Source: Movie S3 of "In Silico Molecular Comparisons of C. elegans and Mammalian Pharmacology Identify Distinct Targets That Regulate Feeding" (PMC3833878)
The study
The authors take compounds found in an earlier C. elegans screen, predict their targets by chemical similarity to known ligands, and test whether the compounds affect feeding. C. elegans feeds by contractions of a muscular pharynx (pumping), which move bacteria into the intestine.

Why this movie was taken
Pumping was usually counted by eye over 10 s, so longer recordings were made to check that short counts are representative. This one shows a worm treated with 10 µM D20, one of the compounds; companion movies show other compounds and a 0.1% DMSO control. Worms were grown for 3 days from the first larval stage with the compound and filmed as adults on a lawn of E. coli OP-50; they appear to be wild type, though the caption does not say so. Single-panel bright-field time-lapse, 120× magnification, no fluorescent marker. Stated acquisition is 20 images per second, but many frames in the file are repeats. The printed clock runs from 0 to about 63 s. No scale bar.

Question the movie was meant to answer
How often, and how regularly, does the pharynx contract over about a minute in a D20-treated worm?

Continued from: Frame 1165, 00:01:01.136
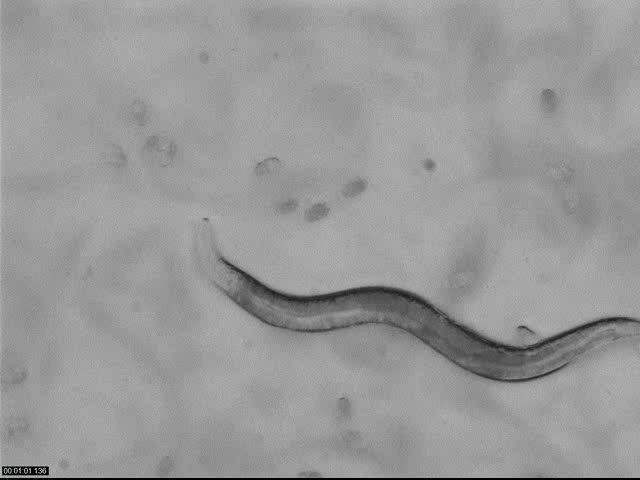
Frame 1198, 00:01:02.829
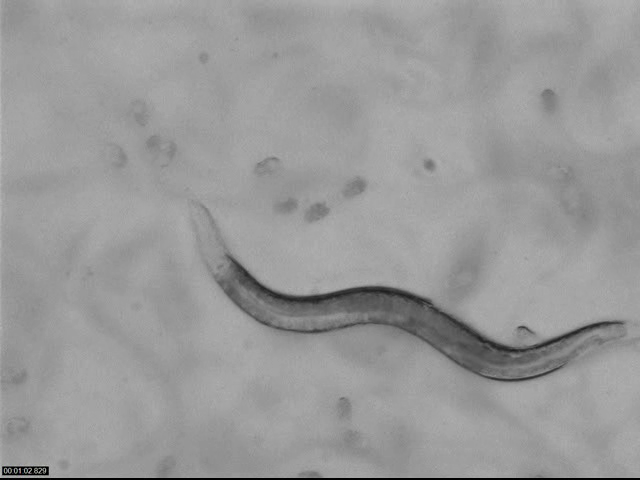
The worm is still dwelling in place, making one fast foraging swing over a trunk that only creeps. Its nose swings away from the egg cluster by about 62.0 s, returns by 62.6 s, then starts to open again, so neck muscle on the two sides probably shortens in turn under RMD and SMD drive. The trunk bends keep their shape, and the swing is not passed back into them. The terminal bulb and tail each advance about a third of a body width, consistent with weak forward drive. Because both ends move together here, this creep differs from the earlier drawing-in of the tail, which supports a defecation contraction, though a second cycle was not seen.

Small dark marks persist in the terminal bulb, probably including the grinder, but show no clear stroke and return while the head swings. The corpus holds no visible plug to follow. This interval therefore adds nothing to the rate of about 3.6 per second seen earlier, and does not show that pumping has stopped. Head and body wall muscle remain active under D20.

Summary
*C. elegans* feeds by contracting corpus and terminal bulb muscle almost together, drawing in bacteria and turning the grinder; relaxation expels liquid, and isthmus peristalsis carries food back. From other work, the muscle's own rhythm needs tonic acetylcholine and MC neurons set the fast rate (PMC4791602). The D20-treated worm crawls slowly at first, then pauses with a mobile head (about 3–5 s). It makes two short reversals with reorientation, from about 5.7 s and from about 21 s. Between them and up to about 26.4 s it crawls forward, often briskly. From then progress slows; from about 35 s the worm stays nearly parked, swinging its head about every 1.3 s over held trunk bends. This fits dwelling on food. Dark plugs, probably bacteria, gather in the corpus and move back toward the terminal bulb several times (14.4–16.0, 30.7–33.5 and 47.7–53.2 s). Between 54.6 and 59 s the tail draws in and re-extends and the terminal bulb then pulls back, very probably a defecation cycle. Body wall muscle and its motor circuits therefore look broadly functional.

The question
The movie gives a partial answer: the pharynx pumps, at about 3.6 contractions per second where it can be followed. The plug in the corpus lengthens and shortens at 3.6 per second from 47.7 to 52 s. The terminal bulb changes at 3.5 to 3.7 per second in successive 3 s stretches between about 41 and 58.5 s, clearest at 44–47 and 54–58 s, while nearby trunk shows no such rhythm. The rhythm looks steady there, with no obvious long arrest. The limits are real: views are 0.1 s apart, so a rate above about 5 per second could be misread and single missed pumps would escape notice. Before about 41 s and after 58.5 s, crawling, head swings and focus hide the strokes, although plug movements show that the pharynx is active. The DMSO worm gives about 4.3 per second in one short stretch measured the same way. D20 may therefore slow pumping slightly, but one worm of each cannot establish it. Arrest under D20 is not supported.

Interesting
First, head swings continue at about 0.8 per second while the trunk is parked (35–55 s), suggesting that head motor circuits run while propulsive drive is low. I am confident of the uncoupling, less so that it is dwelling or related to D20. Long tracking of treated and DMSO worms, with calcium imaging of RMD, SMD and B-type neurons, would test this.

Second, the rear shortens while the head stops swinging, and the terminal bulb pulls back nearly 4 s later (54.6–59 s). From other work, the anterior step follows the intestinal calcium wave by about 3 s (PMC9120479). My confidence is fairly high, though no expulsion or second cycle was seen. The neighbouring worm shortens its rear in the same way at about 10.8 s. Several minutes of filming with intestinal calcium imaging would show whether D20 changes the period.

Third, pumping seems to continue through the posterior contraction (55–58.3 s), since the terminal bulb keeps its 3.5 per second rhythm. My confidence is moderate; whether it pauses at the anterior contraction could not be seen. Electropharyngeogram recording alongside video of the tail would test this.

